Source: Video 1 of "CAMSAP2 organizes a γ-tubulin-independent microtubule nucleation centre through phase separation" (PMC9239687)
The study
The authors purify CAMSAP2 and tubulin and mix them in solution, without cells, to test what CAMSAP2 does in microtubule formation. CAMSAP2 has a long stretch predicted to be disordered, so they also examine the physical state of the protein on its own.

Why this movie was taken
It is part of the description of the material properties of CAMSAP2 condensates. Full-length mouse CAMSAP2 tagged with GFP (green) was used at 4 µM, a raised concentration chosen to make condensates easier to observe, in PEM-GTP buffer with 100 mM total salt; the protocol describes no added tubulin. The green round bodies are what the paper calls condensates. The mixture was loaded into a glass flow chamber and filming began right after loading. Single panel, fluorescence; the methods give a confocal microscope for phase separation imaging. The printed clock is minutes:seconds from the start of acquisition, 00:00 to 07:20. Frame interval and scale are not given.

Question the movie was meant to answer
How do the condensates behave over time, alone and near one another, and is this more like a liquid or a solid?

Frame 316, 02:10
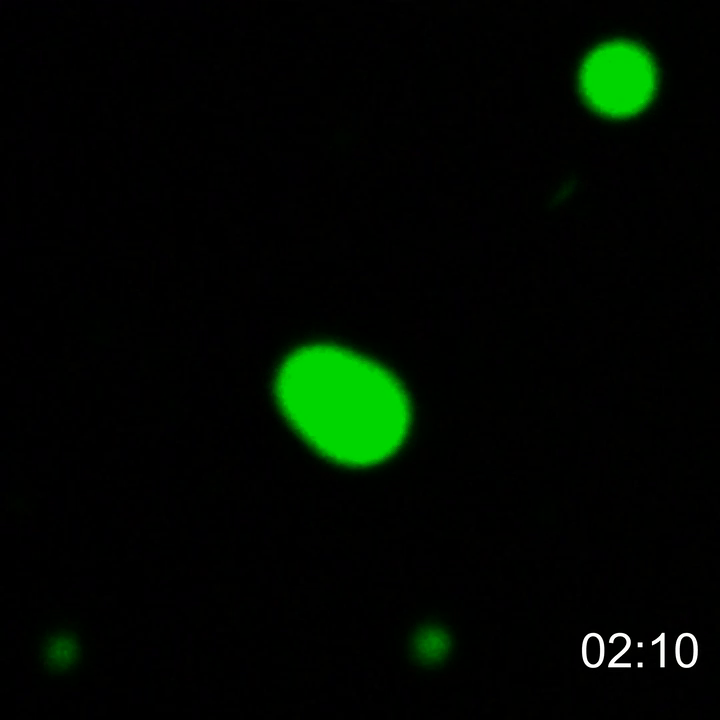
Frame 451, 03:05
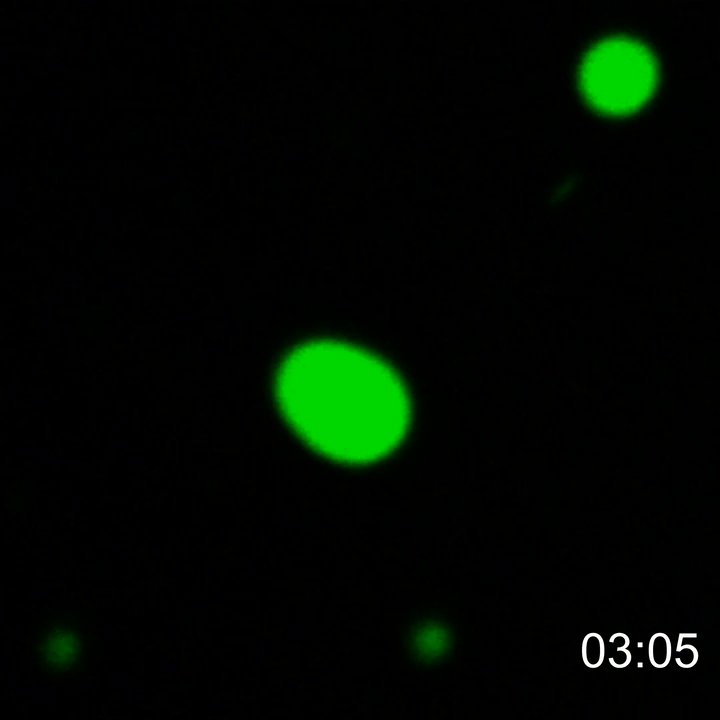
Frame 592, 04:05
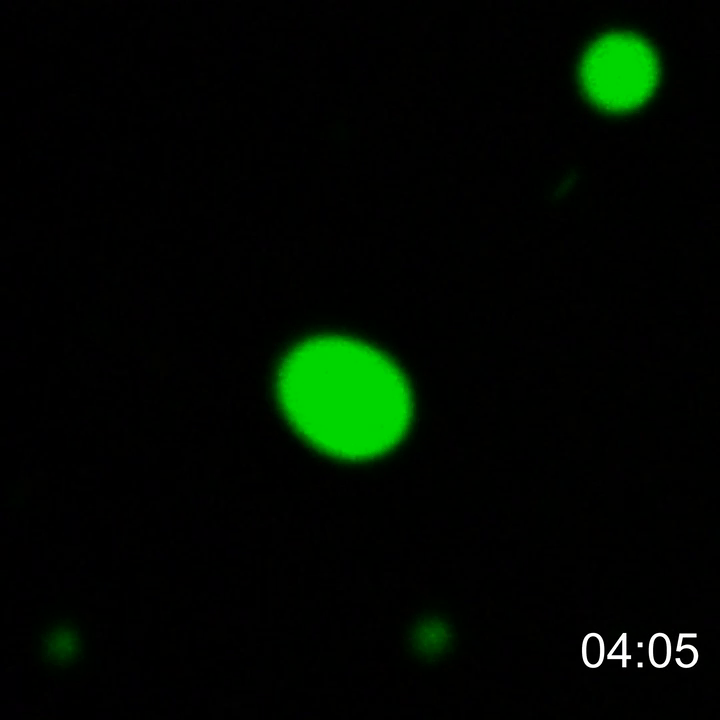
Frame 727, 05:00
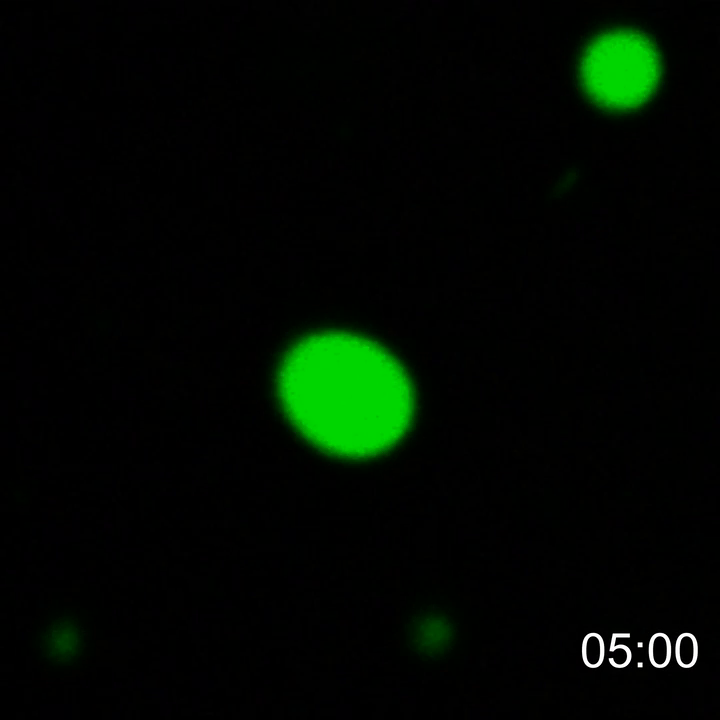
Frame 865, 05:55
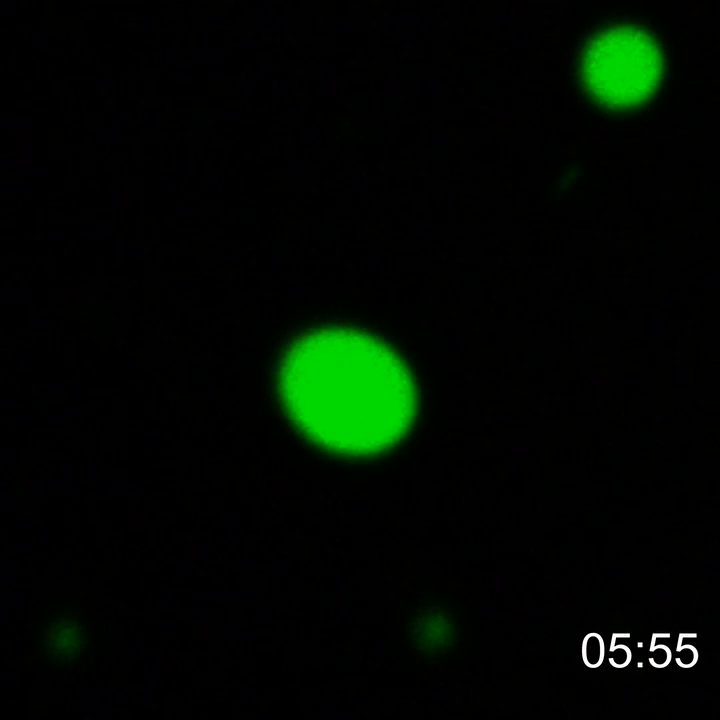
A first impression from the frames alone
Late rounding occurs mainly by broadening of the short axis, with little shortening of the long axis. Frames: the length-to-width ratio falls from about 1.38 to 1.16 between 02:10 and 07:20, but the outline suggests the length shrinks only a few percent while the width grows by more than a tenth (rough ellipse estimate; the early body is egg-shaped). Known geometry: a free prolate droplet of fixed volume making the same change should shorten by about 11% and widen by only about 6%. The isolated condensate's small widening shifts both axes but does not reverse this pattern. Inference: the ends may be held where they meet the glass while the flanks advance, so part of the apparent rounding would be anisotropic spreading rather than return to a sphere. Growth or focus drift added to ordinary relaxation is the alternative. This qualifies how strongly the late phase supports free liquid relaxation; the early loss of the waist still needs flow.

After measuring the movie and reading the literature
Merged droplet widens more than it shortens
In the one fusion filmed, the merged CAMSAP2 droplet widens more than it shortens late on, but a drifting focal plane or simple flattening explains this about equally well, so the single-plane movie cannot show that the glass holds its ends.

The question was whether late rounding of a fused CAMSAP2 body is return toward a sphere, or sideways spreading with its ends held by glass. The deciding data, a focal stack or an image of the contact line, do not exist for this movie, and there is one event.

The reader's geometry is right. At half height the long axis falls 4.1% and the short axis rises 12.1% after 02:10; a free prolate drop of fixed volume should change by -9.9% and +5.3%. The pattern holds at four of five thresholds and nearly vanishes beside the clipped display level. The isolated body, unchanged at half height, does not cancel it.

The cause is open. Together the two axes equal ordinary rounding plus a uniform 6 to 7% enlargement of the section. The ends then stay nearly still because shrinkage and enlargement cancel there, so still ends do not show attachment.

Focus drift is the leading source of enlargement. Both small bodies lose over half of their brightness without narrowing, the isolated body's edge blurs from 7.7 to 13.5 px while the merged body's blurs much less, and the field slides sideways. A plane rising past a small equator toward a larger one would do this, and a fixed-volume model with moving focus fits to 0.92 px.

Several results go against treating drift as the whole answer. That best fit needs an unusually thin optical section; with ordinary thickness its error is 1.34 to 1.46 px. A body losing 9 to 15% of its height under fixed focus fits as well, 0.97 to 1.07 px, although it leaves the fading bodies and the blurred isolated edge unexplained. Tying volume to the starting lobes also favours some enlargement or flattening. Lone droplets in Video 2 and the three FRAP repeats enlarge without fusion. Spreading on glass is therefore possible; nothing measured requires it to be anisotropic.

Rounding also slows: the last ratio is about 1.17, against 1.02 to 1.04 for the isolated body. An apparent plateau is not robust, because at one threshold a slow continuing decay fits as well. Footprint, hardening and slow relaxation are untested.

The paper shows the same event in Fig. 3E, and uses it with slow FRAP to suggest high viscosity, without shape measurements; its source data hold FRAP values only. Wetting as a confounder of fusion assays is already recognised.

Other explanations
1. Ends held at the glass while flanks spread (about 15%). For: ends barely move, flanks move out, rounding slows. Against: uniform enlargement plus fixed-volume rounding predicts nearly the same end positions, so end stasis is not diagnostic; no contact line is visible. Not excluded. 2. Isotropic flattening or settling on glass (about 25% as main cause). For: fits the contours as well as drift, with a more ordinary section thickness; Video 2 and the three FRAP repeats show lone droplets enlarging. Against: fixed focus does not account for the fading small bodies or the isolated body's blurred edge. 3. Continuing growth (about 10%). For: adding constant enlargement improves the drift fit. Against: the isolated body does not widen at half height after 02:10. 4. Bleaching or clipping alone (about 3%): both should shrink contours, but the merged body's grow; clipping does alter the numbers. 5. Small bodies dissolving rather than defocusing: their widths do not fall, so not favoured, but not excluded. 6. Hardening that slows rounding: untested and separate from the widening.

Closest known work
Nearest opened: PMC11480758 (passages read): ELF3 prion-like domain condensates coalesce and gradually wet glass; fusion assays may need surface functionalization or optical traps to avoid wetting; relaxation of an ellipse to a circle is used for timing; gel-like change after about 30 min. Same: wetting as a confounder of fusion. Different: another protein, and no long/short-axis accounting in the passages read. What is left as new is only the axis accounting for this single CAMSAP2 event. PMC8514506 (passages read): droplets settle on a coverslip; fusion done between trapped beads. PMC11919390 (abstract only): confocal contact angles of condensates need optical correction. PMC11788481 (abstract only): simulated coalescence can be kinetically arrested. PMC9239687: source, passages read. No CAMSAP2 fusion-geometry paper found.

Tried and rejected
Subtracting the isolated body's size change does not remove the pattern at thresholds 60 to 190, and enlarges the discrepancy at 150 and 190; at 30 it nearly does. End positions do not separate pinned ends from uniform enlargement. A fit in which neither focus nor body height changes was rejected (2.31 px). An early tied-volume spreading fit looked worse (late 1.22 px), but with volume free spreading matched drift, so I withdrew the claim that spreading fits poorly. A true plateau was weakened by the start-time test. Starting-lobe circles give a volume-equivalent diameter of 98 px at threshold 107 against a final section about 127 px across: off-centre slicing, flattening or growth is needed, and this cannot be resolved. A check gave no output; repeated as a check.

